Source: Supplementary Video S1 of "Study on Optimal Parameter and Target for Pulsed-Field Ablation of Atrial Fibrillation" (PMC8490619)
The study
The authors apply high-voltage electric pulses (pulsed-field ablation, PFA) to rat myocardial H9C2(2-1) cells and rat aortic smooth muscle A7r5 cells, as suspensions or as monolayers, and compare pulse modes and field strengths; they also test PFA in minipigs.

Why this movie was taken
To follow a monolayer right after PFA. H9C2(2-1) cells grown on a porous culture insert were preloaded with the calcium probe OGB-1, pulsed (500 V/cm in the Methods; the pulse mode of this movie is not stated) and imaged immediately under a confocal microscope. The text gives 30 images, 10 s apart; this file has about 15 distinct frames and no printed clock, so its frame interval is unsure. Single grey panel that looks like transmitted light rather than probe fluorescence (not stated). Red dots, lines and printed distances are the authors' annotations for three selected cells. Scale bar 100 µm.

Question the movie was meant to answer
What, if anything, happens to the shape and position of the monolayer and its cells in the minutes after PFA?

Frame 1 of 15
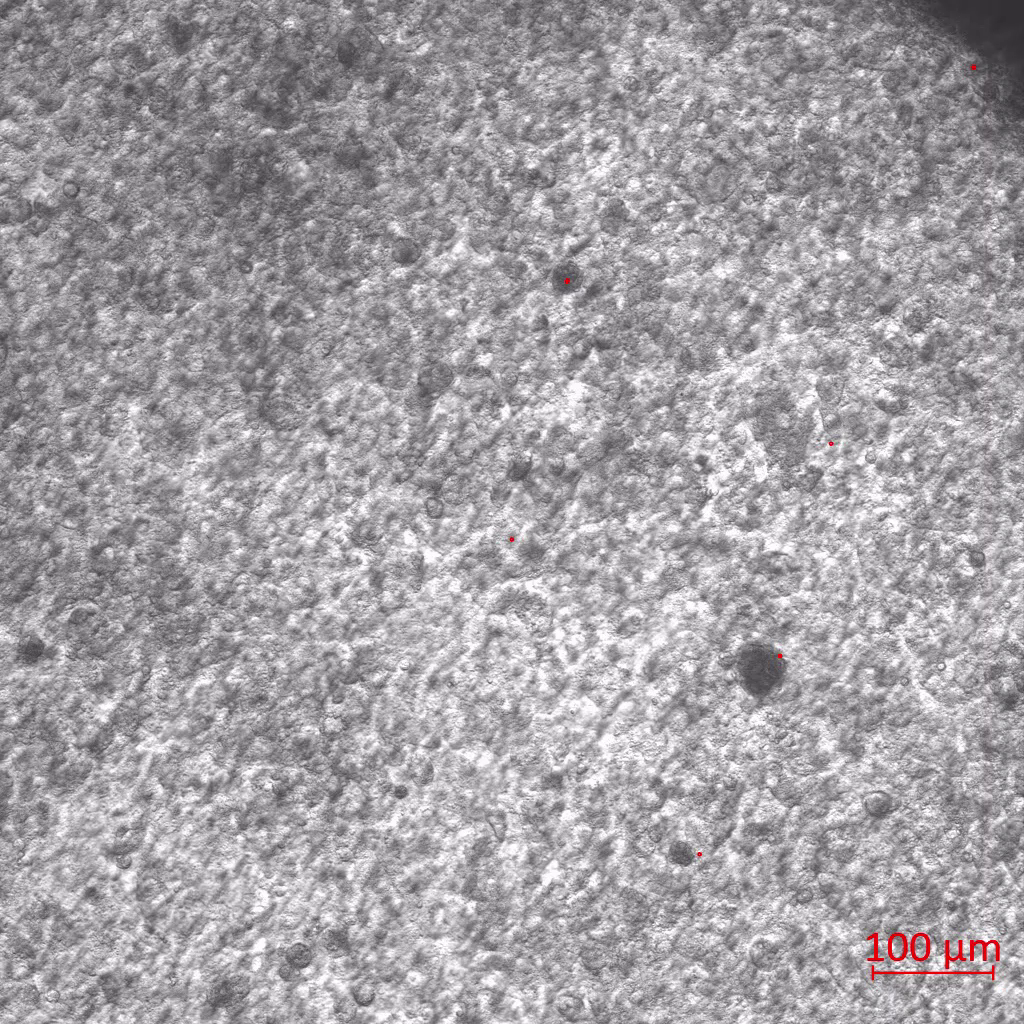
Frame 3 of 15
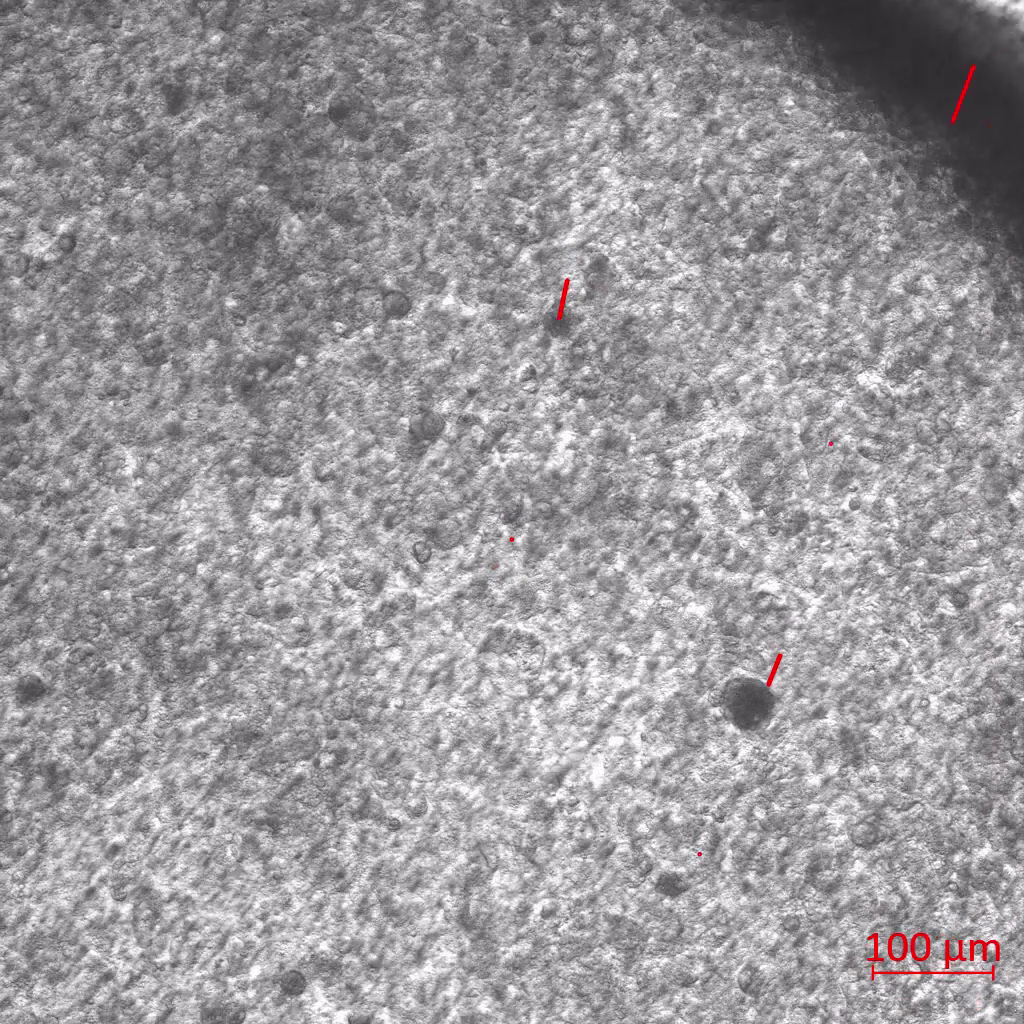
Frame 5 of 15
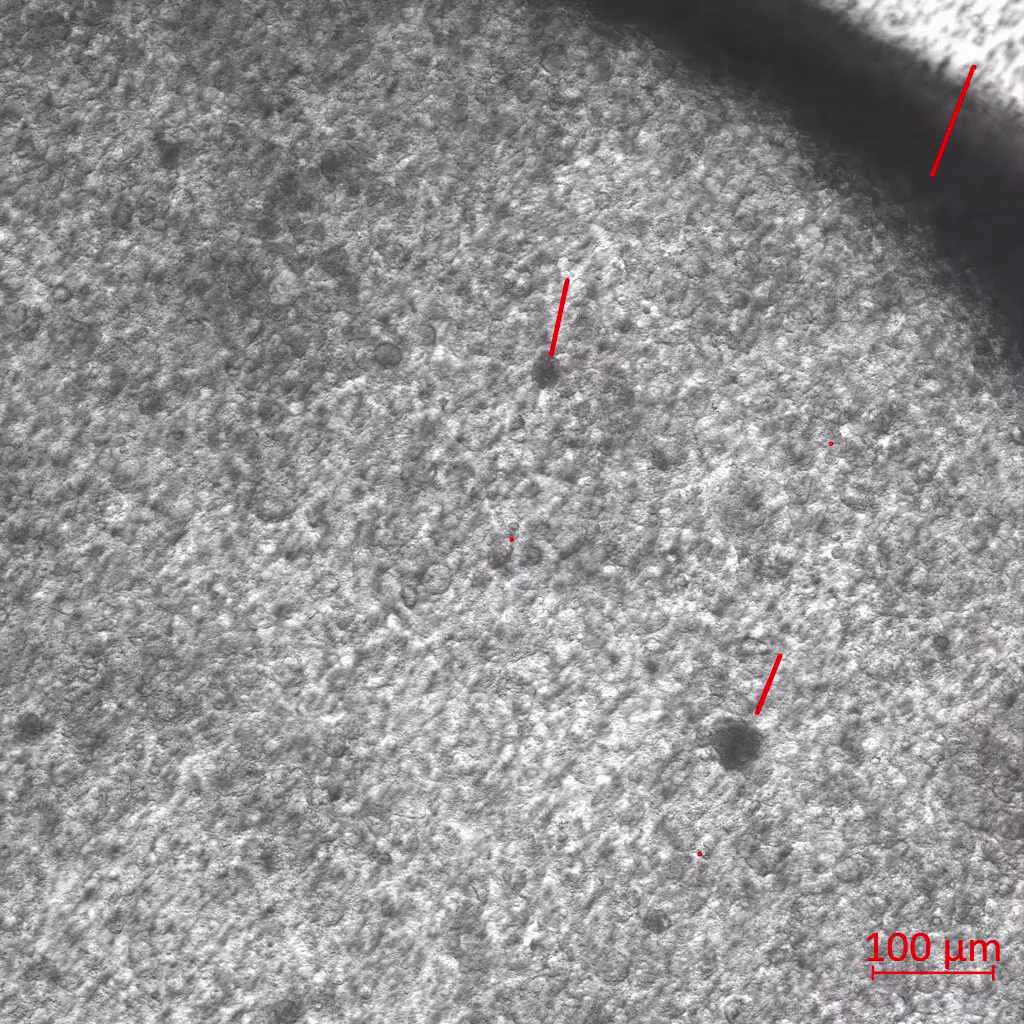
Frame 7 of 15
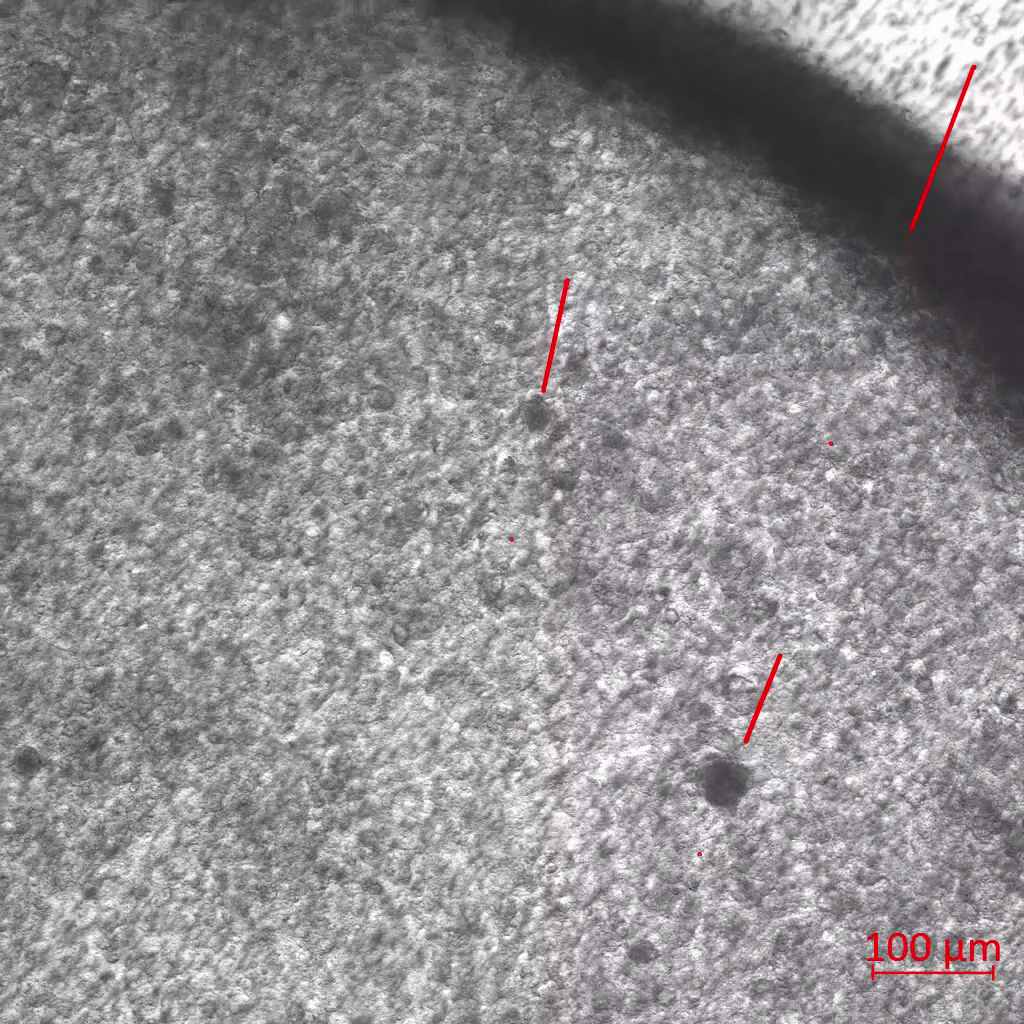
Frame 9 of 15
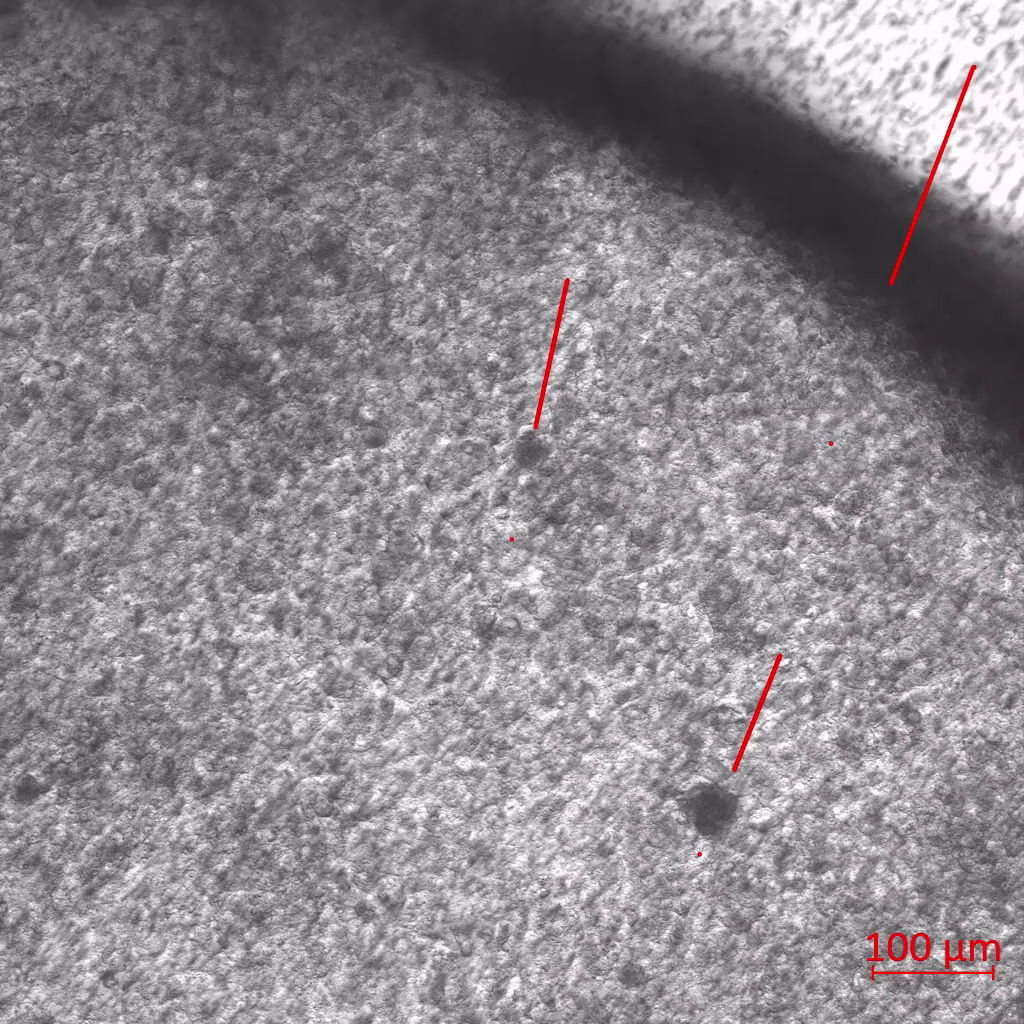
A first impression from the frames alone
The sheet retracts as one tear-free, connected layer instead of breaking into single rounded cells. Seen: the margin, the upper dark cell, the clump and a far dark cell all move inward together for the whole movie. They keep their neighbours, and bare membrane opens only behind the margin. Known: electroporation is usually described as an injury to individual cells (pores, calcium entry, ATP loss, actin damage). Inference: the cell-membrane grip fails or slips, while cell-cell contacts or a shared matrix still carry tension across hundreds of micrometres. A tissue-level mechanical effect like this could complicate ablation or viability readouts on inserts, because bare area need not mean dead cells.

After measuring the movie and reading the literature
Pulsed heart-cell layer shrinks as one sheet
After strong electric pulses, a layer of rat heart-derived cells slides inward and shrinks smoothly with no large tear seen in the part that could be tracked, which the authors already report.

Two tests the claim needs cannot be run: a film of an unpulsed H9C2 insert, and a view of cell junctions during the motion. A third, a search for small openings, came out mixed. So the cause is untested, and 'tear-free' is narrowed to large tears in the tracked field of one sheet.

What is seen is a layer sliding inward over a still membrane. Membrane patches clear of the red marks stayed put in 263 of 265 checks, and a fixed pattern, probably the membrane seen through the cells, is present under the sheet in early frames. The field centre moves about 185 µm and the tracked area falls by about 23%, with slowing speed.

Is it one piece? With separate 39 µm patches, 0 of 309 neighbouring pairs moved apart; with 59 µm patches, 0 of 139. With 26 µm patches, 22 of 358 pairs moved apart and 113 of 437 tracks were lost. Stricter matching removed the openings but left only 60 pairs, so mismatch is likely, not proven. Synthetic long tears were found in each of four steps; short tears mostly were not. Bright-hole controls make 33 µm holes unlikely in early frames and 20 µm holes unlikely late, but not early. My earlier count of 764 pairs used overlapping patches and is withdrawn as independent proof.

The interpretation is partly supported. Continuity over tens to hundreds of micrometres, and slipping on the membrane, follow from the motion. Whether cadherins, matrix or both hold the sheet, and whether it actively contracts or only relaxes, is open.

The paper already reports the main finding: whole-layer H9C2 shrinkage with intact junctions and weak grip, and A7r5 cells that shrink singly in place. Figure 1D shows the contracted disc with mixed live and dead cells, but also notches and pale patches. Figure 2 shows displacement in three modes and a still A7r5 layer. Supplement text names bi-polar short pulses for this movie; its figures could not be displayed.

The nearest outside work shows fibroblast layers peeling from their edges in minutes after shaking or a medium change, and shrinking even with actin remodelling blocked. That makes handling a serious rival here, since the cells were washed and given new medium. The still A7r5 layer argues against handling alone, but it is another cell line.

What remains new is measurement only. The decisive test is a sham-handled H9C2 insert filmed from before the pulse, with junction labels and with and without a myosin inhibitor.

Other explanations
1. Handling or overgrowth peel as main trigger (about 0.3). For: dense fibroblast layers peel after shaking or medium change; these cells were washed and given new medium. Against: A7r5 under the same protocol did not move, but it is a different cell line and not a sham.
2. Active calcium-driven contraction as contributor (about 0.35, not exclusive). For: calcium flashes during shrinkage. Against: mono-polar short pulses gave similar displacement with gentle calcium changes; the authors say displacement depends on the chosen field and precise comparison failed.
3. Layer already loosened into cells or small groups, carried by shared matrix or flow (about 0.15). For: junctions unresolved; 22 of 358 opening pairs and many lost tracks at 26 µm scale; short synthetic tears missed. Against: 0 of 309 and 0 of 139 at larger scale; near-affine motion.
4. Stage or insert movement (<0.02). Against: 263 of 265 membrane patch-steps still and the fixed pattern under the sheet in early frames.
5. Matrix rather than cell junctions carries the tension: cannot be separated.

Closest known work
Nearest: PMC8490619 (source, opened). Same phenomenon, same claim of intact connections and weak grip. What is left as new is only measurement: strain (area ratio 0.772), slowing, and the patch-scale tear limits.
Nearest outside it: PMC13274700 (passages opened): fibroblast layers peel from edges in 5-25 min, triggered by shaking or medium change, shrink in both directions, sometimes with rolled sides; actin drugs do not stop it, trypsin is the exception among the treatments with fixation. Differs: no pulses, PDMS, NIH-3T3.
PMC3531359 (passages opened): electroporated HMEC-1 monolayers show swelling, more covered area and actin changes at 10 min; no whole-sheet retraction in passages read. It cites Kanthou 2006 on HUVEC inserts, not opened.
PMC3382426 (passages opened): electroporation changes adhesion over hours to days; no sheet retraction in passages read.
PMC10008632 (passages opened): smooth muscle sheets tear and retract by contractility over days; no pulses.
PMC9612150, PMC9409892, PMC10949974 (passages opened): cardiomyocyte electroporation; no matching retraction in passages read.

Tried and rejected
Stage drift: rejected. Repeated or spliced frames: consecutive frames all differ and speed is smooth. '764 of 764 pairs draw closer': withdrawn as independent evidence because patches overlapped. 'Tears of 4-16 µm would be seen': withdrawn; only long ones are reliably found. Per-step openings of more than 3 px in the real frames: 5-23 of about 441-507 pairs per step; that region includes the rim late in the movie and was not cleaned further. Zero-shift patches: traced to a fixed pattern under the sheet. Low displacement in bottom rows: border failure with possible pull from that pattern. Extrapolated zero point: far outside the frame, not used. Times in seconds: not given, frame interval unsure. Video_2: unrelated.

